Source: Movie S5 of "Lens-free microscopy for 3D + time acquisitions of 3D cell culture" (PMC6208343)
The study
The authors built a lens-free holographic microscope that works inside an incubator, and use it to follow 3D cultures of RWPE-1 cells (immortalised, non-cancerous human prostate epithelial cells) for days, asking how cells and clusters behave with each other and with the matrix.

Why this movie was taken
It is a region of interest from the first experiment, in which cells were seeded on the surface of a Matrigel drop; no beads were added. Nothing is labelled: bright objects are cells and clusters computed from holograms taken at many angles. Colour is depth, not a marker: for each view, blue is nearest (shallowest in the top view) and red deepest. Large panel: top view (xy); right and bottom panels: side views (yz and xz), which are blurred along z by the method. A thin green outline marks the cells the authors follow. The clock is hours:minutes since the start of culture, 67:51 to 279:27, 185 frames, roughly 70 min apart. Scale bar 350 µm.

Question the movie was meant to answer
How do the outlined cells change in size, shape and position over days, and what do the surrounding clusters do meanwhile?

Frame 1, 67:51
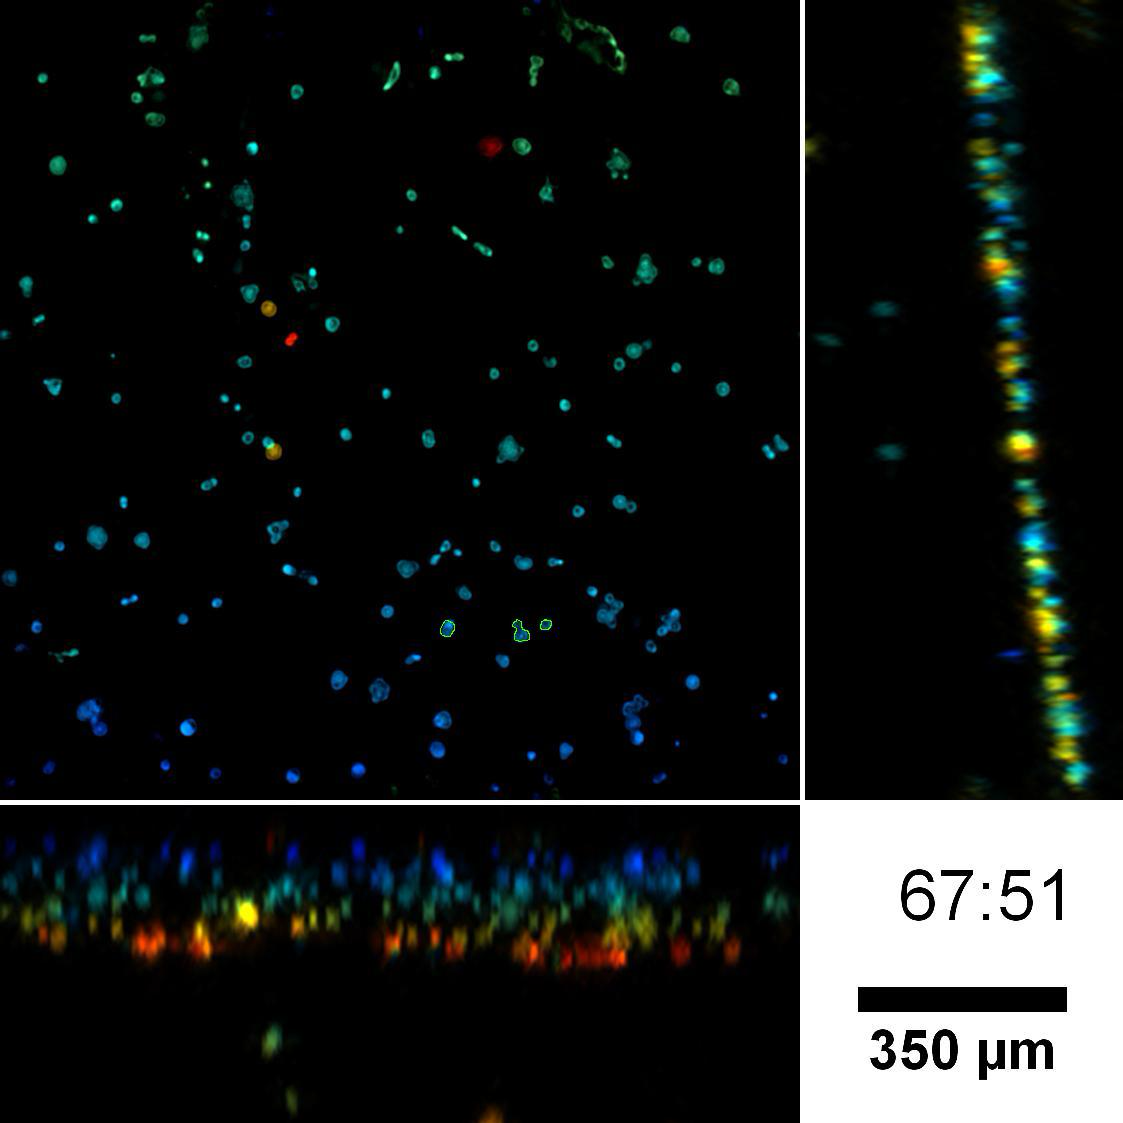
RWPE-1 cells, a non-cancerous prostate epithelial line, are growing on Matrigel, a basement-membrane gel rich in laminin and collagen IV. Cells normally grip these proteins through integrins and each other through E-cadherin. In other 3D cultures, that contact lets single cells divide into rounded acini, while neighbours may also crawl together and merge, and pulling on the gel can draw clusters closer. The movie asks which of these behaviours the outlined cells use over the coming days, and how surrounding clusters respond.

Nearly three days after seeding, the population is still sparse and dispersed. Most cells lie on the gel surface: the side views show them in one thin, sloping layer that probably follows the drop's curvature. Only a few lie well below it, perhaps carried into or having entered the gel. Many are compact, round single cells or small spheres about 20–30 µm across, beside doublets and lumpy clusters that could come from division or aggregation; one frame cannot separate these, nor show who has already moved. A few cells are elongated, suggesting spreading or migration. The three outlined objects, a rounded one, an irregular one that looks like two or more joined cells, and a small one beside it, are still separate, with free surface between them.

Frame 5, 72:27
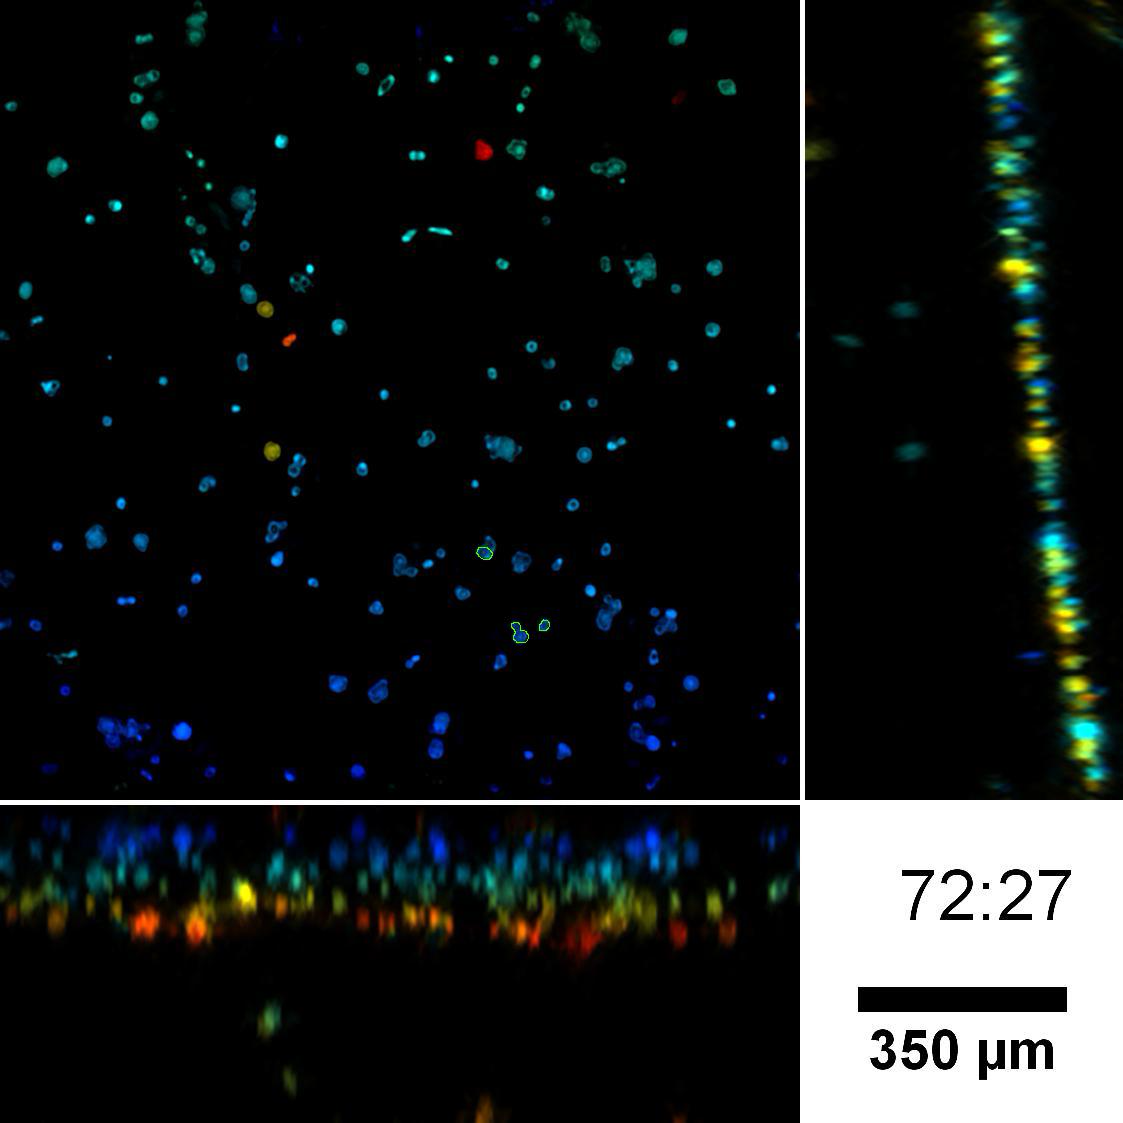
The rounded outlined cell has begun to migrate. It crosses about 140 µm of gel surface in 4.6 hours, at a fairly steady 30 µm/h or so, stretching out for much of the way and rounding up again on arriving beside a neighbour. Front protrusion gripping laminin through integrins, with actomyosin drawing in the rear, probably drives this. The path could reflect a cue from that neighbour or a chance encounter, and one contact doesn't establish adhesion.

The irregular outlined pair pulls into a more compact form, then stretches out again. The small cell beside it briefly extends toward it but retracts, so they remain separate. Elsewhere, some elongated cells travel and loose groups rearrange, while many larger clusters hold position.

The layer and the deep cells rise together, so that depth change reflects gel or instrument drift, not climbing.

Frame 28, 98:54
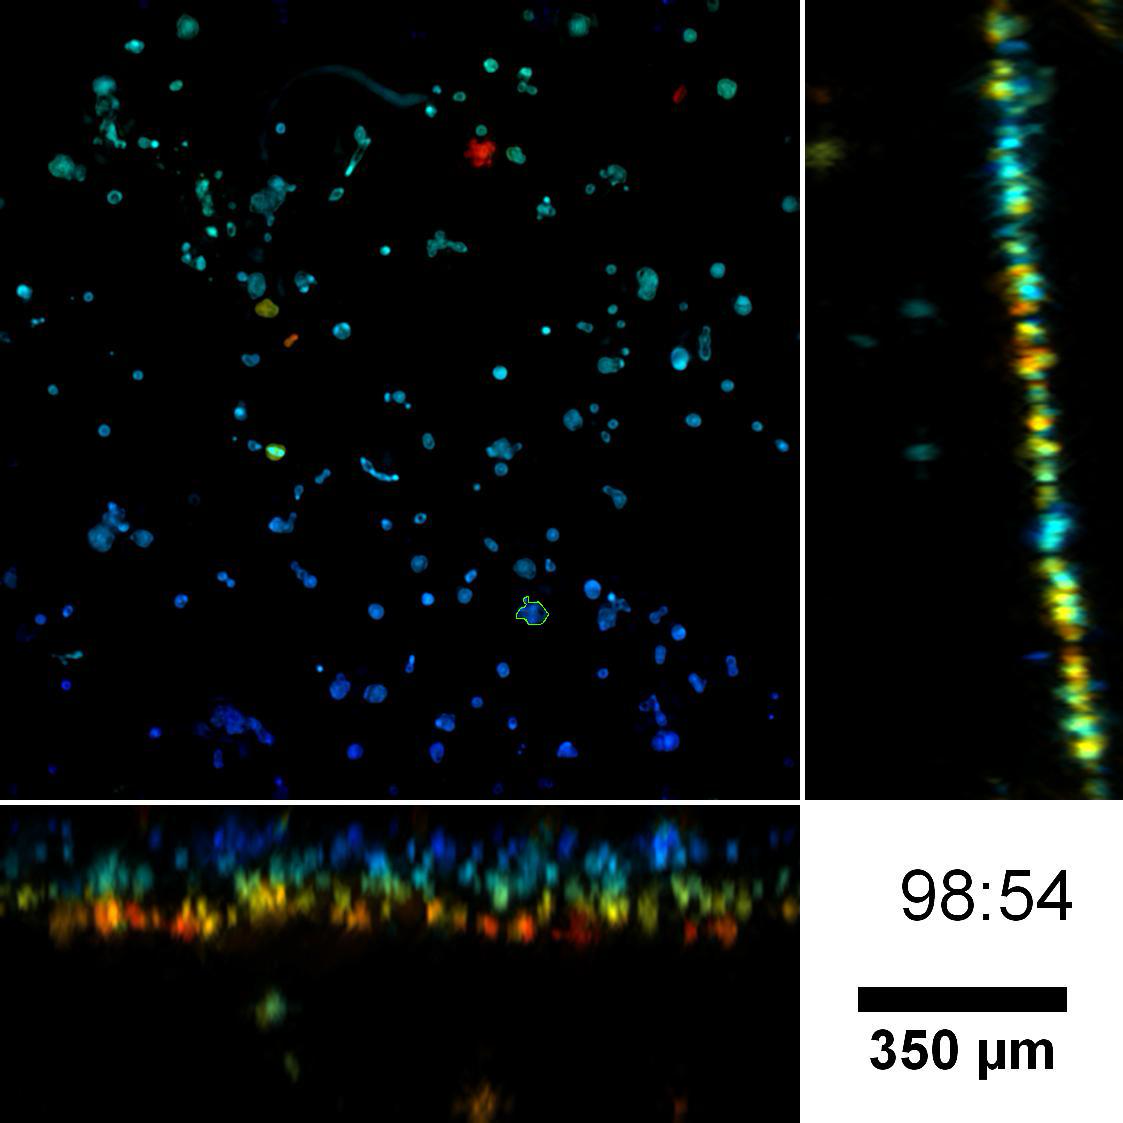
The outlined cells now build a cluster by aggregation. The rounded migrant does not stay with the neighbour it had reached; by 77:03 it has travelled on and joined the irregular pair, forming a stretched chain about 90 µm long. Over roughly the next 12 hours the chain shortens into a compact body, and between 89:42 and 92:00 the small cell beside it joins, leaving one lumpy mass about 50 µm across by 98:54. E-cadherin contacts probably hold the cells while cortical actomyosin rounds the group up; division could contribute but isn't needed to explain this.

Elsewhere, a large loose cluster at the shallow margin absorbs a round neighbour, sends out a strand about 140 µm long near 86:15, then draws it in. The group's centre shifts some 180 µm overall, only about 7 µm/h, so groups move too, though more slowly than the migrant.

Deep cells barely move sideways, suggesting gel confinement. One, with no visible partner at its depth, becomes larger and lobed, more suggestive of division.

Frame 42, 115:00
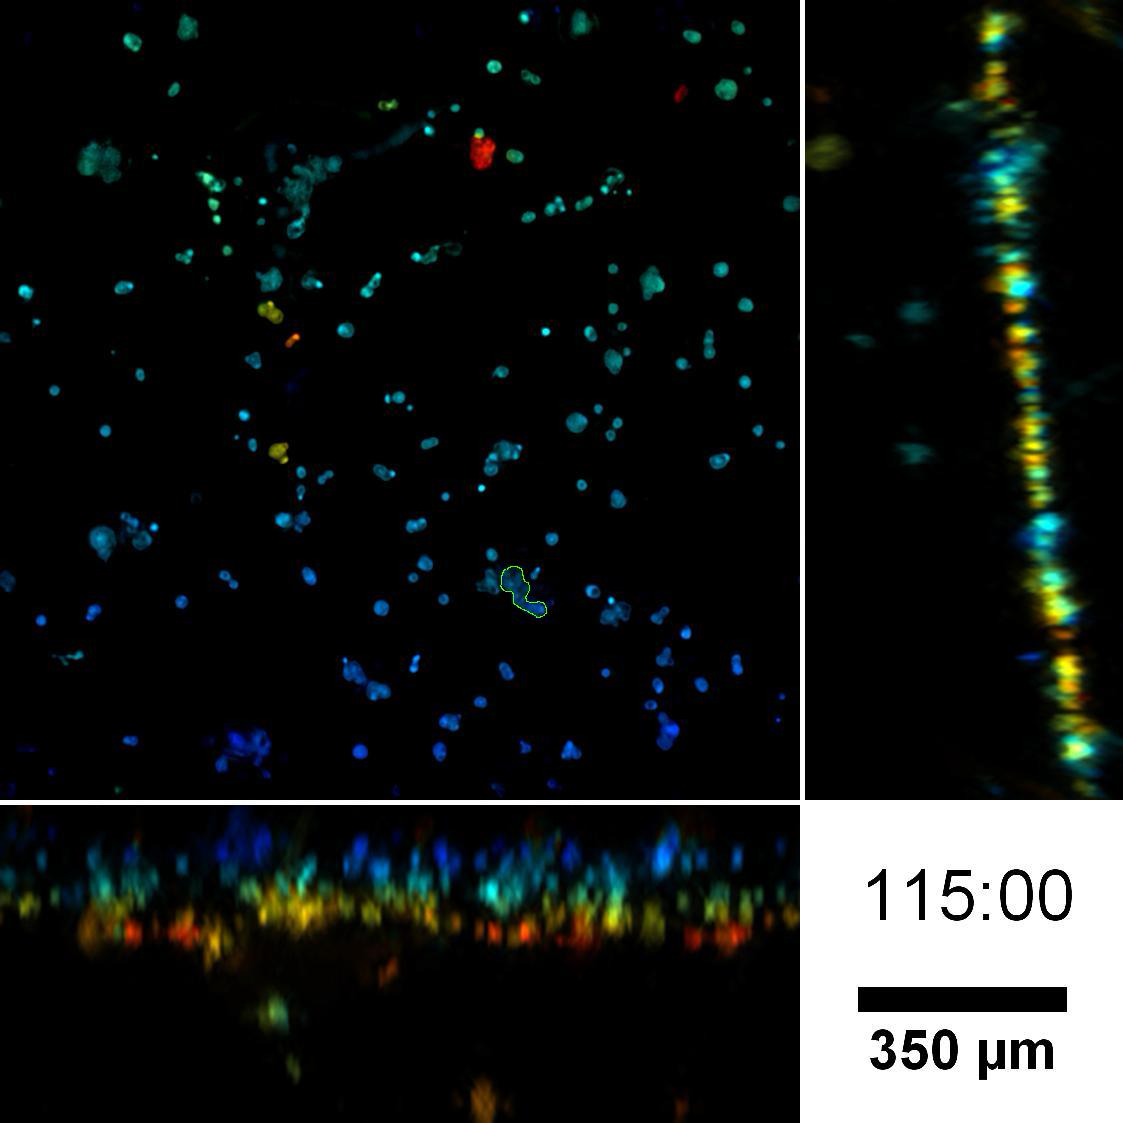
The outlined cluster now reaches out and recruits a much larger partner. It changes shape without net progress until about 106:57, then extends an arm toward the neighbouring sphere, lengthening by 112:42; by 115:00 the two form one chain about 100 µm long. The arm probably pulls through integrin grip on the gel, but the sphere also shifts toward the cluster, so traction or its own crawling may help. Beside them, smaller round cells converge into a lobed group that now abuts the chain.

Aggregation is widespread: a straggling strand collapses into a compact cluster about 70 µm across, and two nearby spheres come into contact. The lobed cells beside one large sphere end up apart from it, so contact does not always hold.

Two deep cells become more lobed in place, again favouring division. A few others now sit below the surface layer while their neighbours do not. They lie beside a smooth, faint arc several hundred µm long that leaves the layer and, by 115:00, has sagged and broken up against a loose cluster. This is perhaps a fold or torn edge of the gel, so these cells may be following a local pocket rather than invading intact matrix.

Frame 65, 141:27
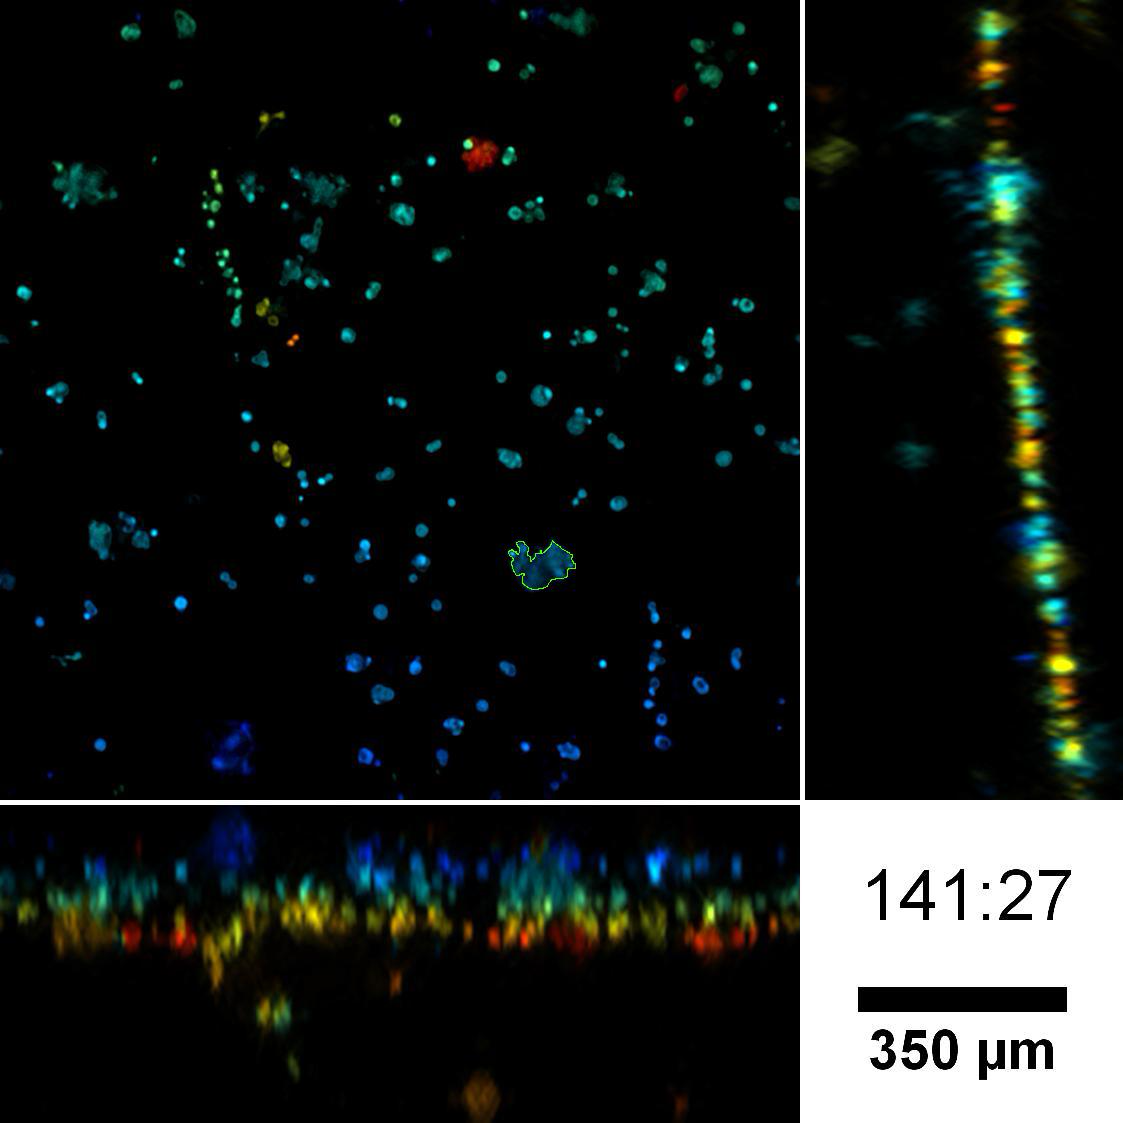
The outlined chain becomes the core of a much larger aggregate. By 116:09 it has fused with the lobed group beside it. It then stretches toward the clusters beyond its far end, touches them at about 121:54 and takes them in by 123:03, leaving a body roughly 150 µm long at 124:12. From about 132:15 it shortens to roughly 110 by 80 µm but keeps a ragged, protrusive edge. Cortical contraction and cell-cell adhesion probably gather the mass while its edge cells still pull on the gel. Its projected area roughly doubles, explained mostly by mergers, though division may add cells.

Elsewhere, clusters also come apart. A loose cluster near the deep cells stretches into a stalk and now lies in several pieces, and another, at the shallow side, disperses into a short, straight file of separate round cells. A longer file forms beside the stalked cluster, at the edge of the sunken region, perhaps following a gel edge or matrix strained by cell traction. At the shallow margin, a bright sphere drifts up to the ragged cluster by about 132:15, stays in contact for some seven hours, and is no longer separate by 140:18, so it was probably absorbed.

The deepest cluster widens in place, further favouring division there.

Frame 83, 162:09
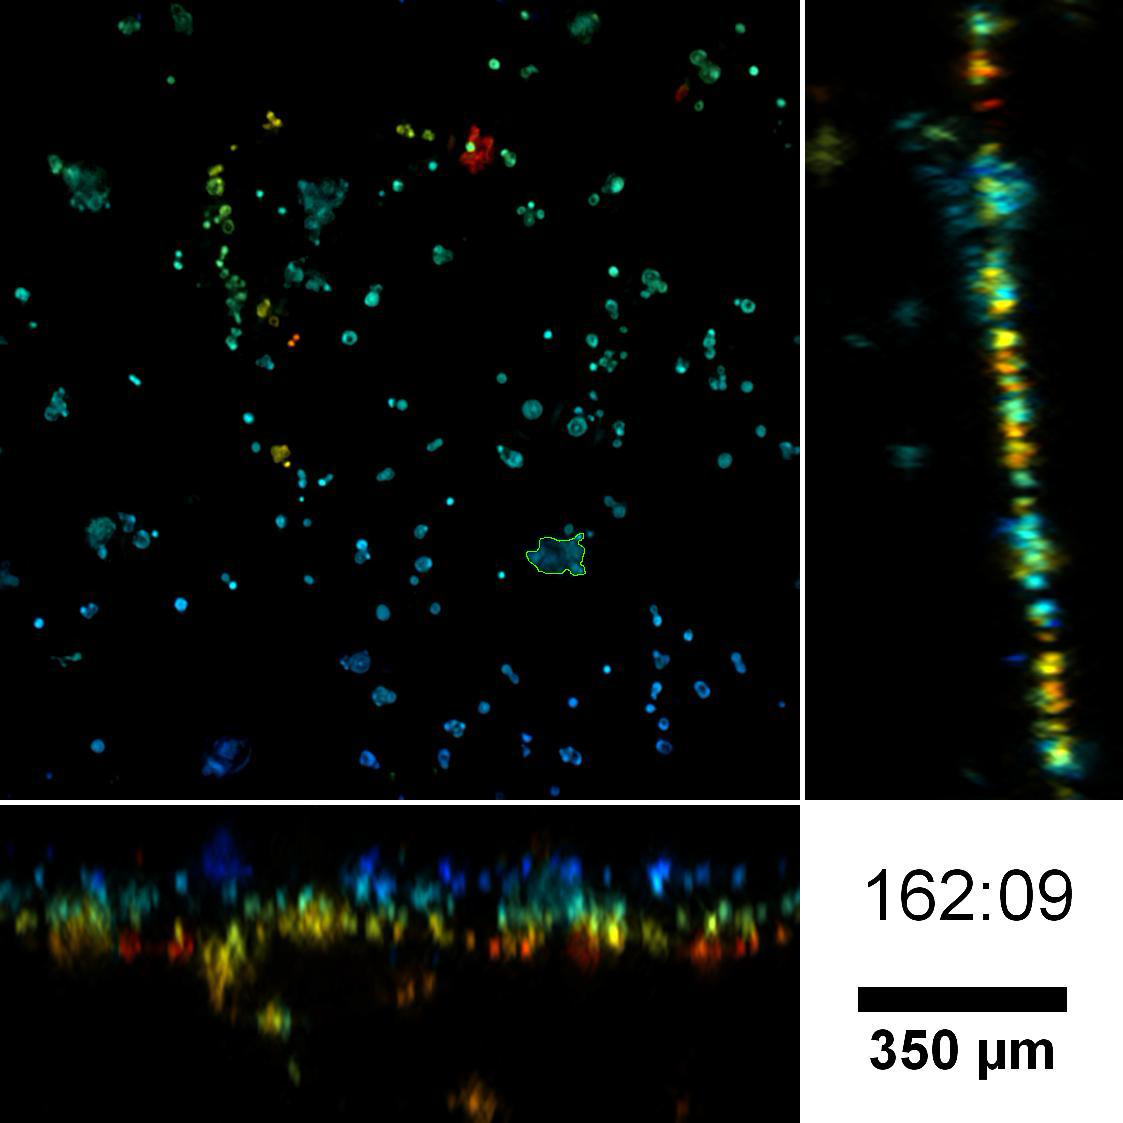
The outlined aggregate stops growing and turns to remodelling itself. It stretches out, compacts and re-extends in new directions, most clearly around 151:48–158:42, then shortens into a blocky mass about 100 by 80 µm, while its projected area hardly changes. Its centre moves only some 40 µm in 20 hours, far slower than the single migrant. Edge cells probably pull on the gel in competing directions while junctions and actomyosin hold the mass together, so traction changes its shape more than its position. A small round cell now lies about 40 µm from its edge. It first shows at about 150:39, against the tip of an extension that later withdraws, so it may have been shed there, but its origin is unclear.

The stalked loose cluster partly reverses its break-up: its upper pieces draw together by about 155:15, though lower fragments stay apart. Fragmentation is therefore not final. A lumpy cluster near the outlined mass rounds up into a rim around a bright centre, as several spheres now show rims. This could mean early acinar organisation, but holographic contrast can also produce rims, so a lumen is not established.

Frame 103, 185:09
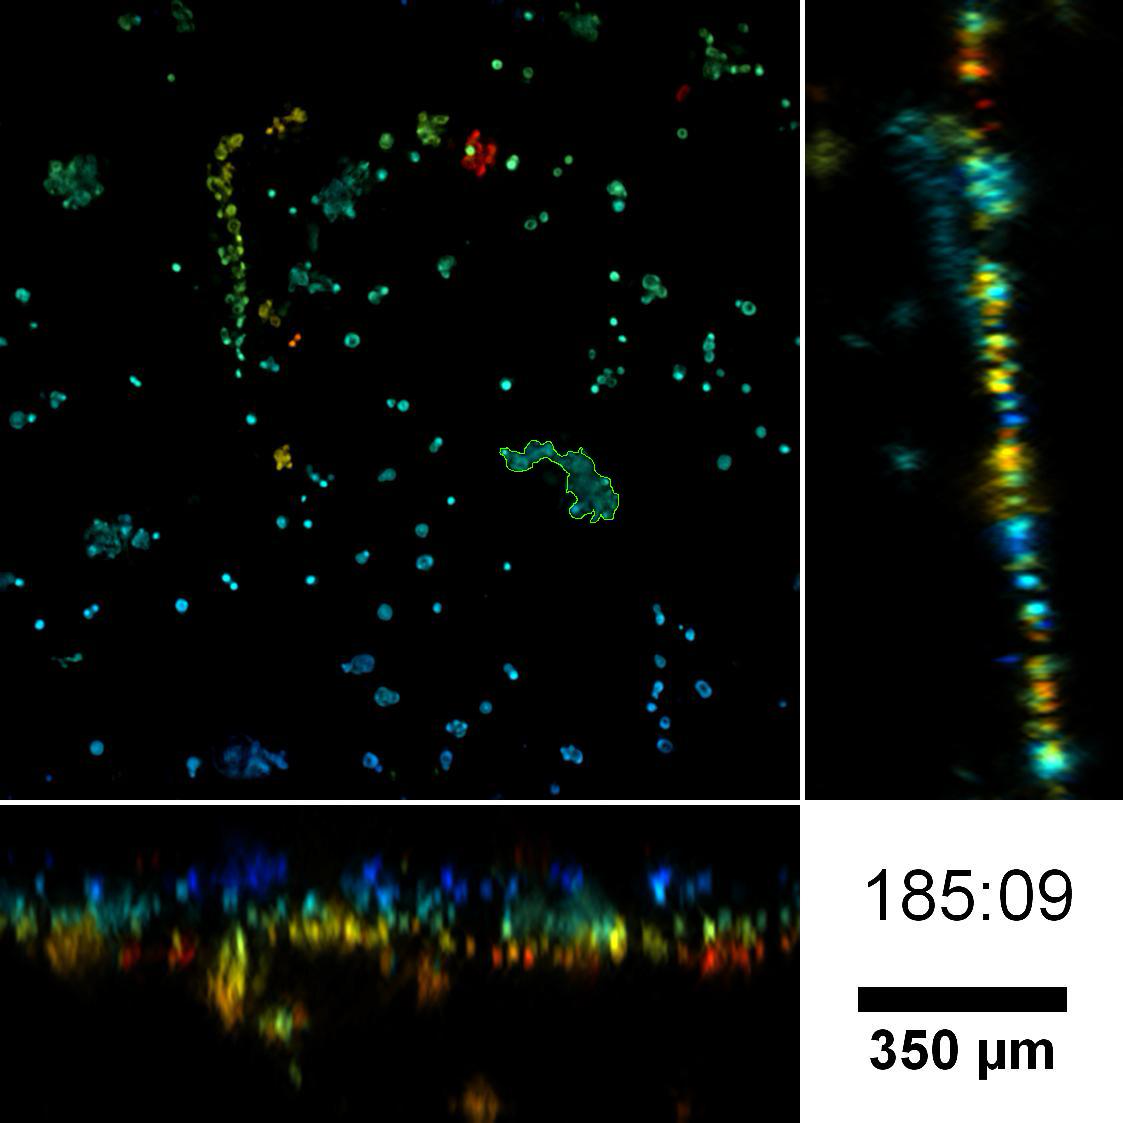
The outlined mass starts travelling and recruiting again. It first takes in a neighbouring pair, which is close by 170:12 and a knob on its edge by 173:39, then sends an arm toward the large rimmed sphere ahead at 178:15–179:24 and becomes star-shaped by 181:42. Meanwhile that sphere loses its rim and turns ragged; at 182:51 the two are joined. By 185:09 the mass has also taken in a row of neighbouring spheres, forming a curved band over 200 µm long. The rear draws in about 45 µm in 3.5 hours, against only a few µm/h before. Edge cells probably pull through integrins toward each partner while actomyosin draws in the rear. So the earlier stay-in-place remodelling was a pause, and a rim does not mark a settled acinus.

In the last few hours, several quiet spheres that do not touch the mass begin to shift toward it by about 5–7 µm, an early hint that it is pulling on the gel.

Elsewhere, loose cells near the deepest cluster gather into one compact group. The longest file becomes a more continuous strand, about 400 µm long, slanting below the surface layer, perhaps along a gel edge or strained matrix. Many small spheres and the deep cells stay put.

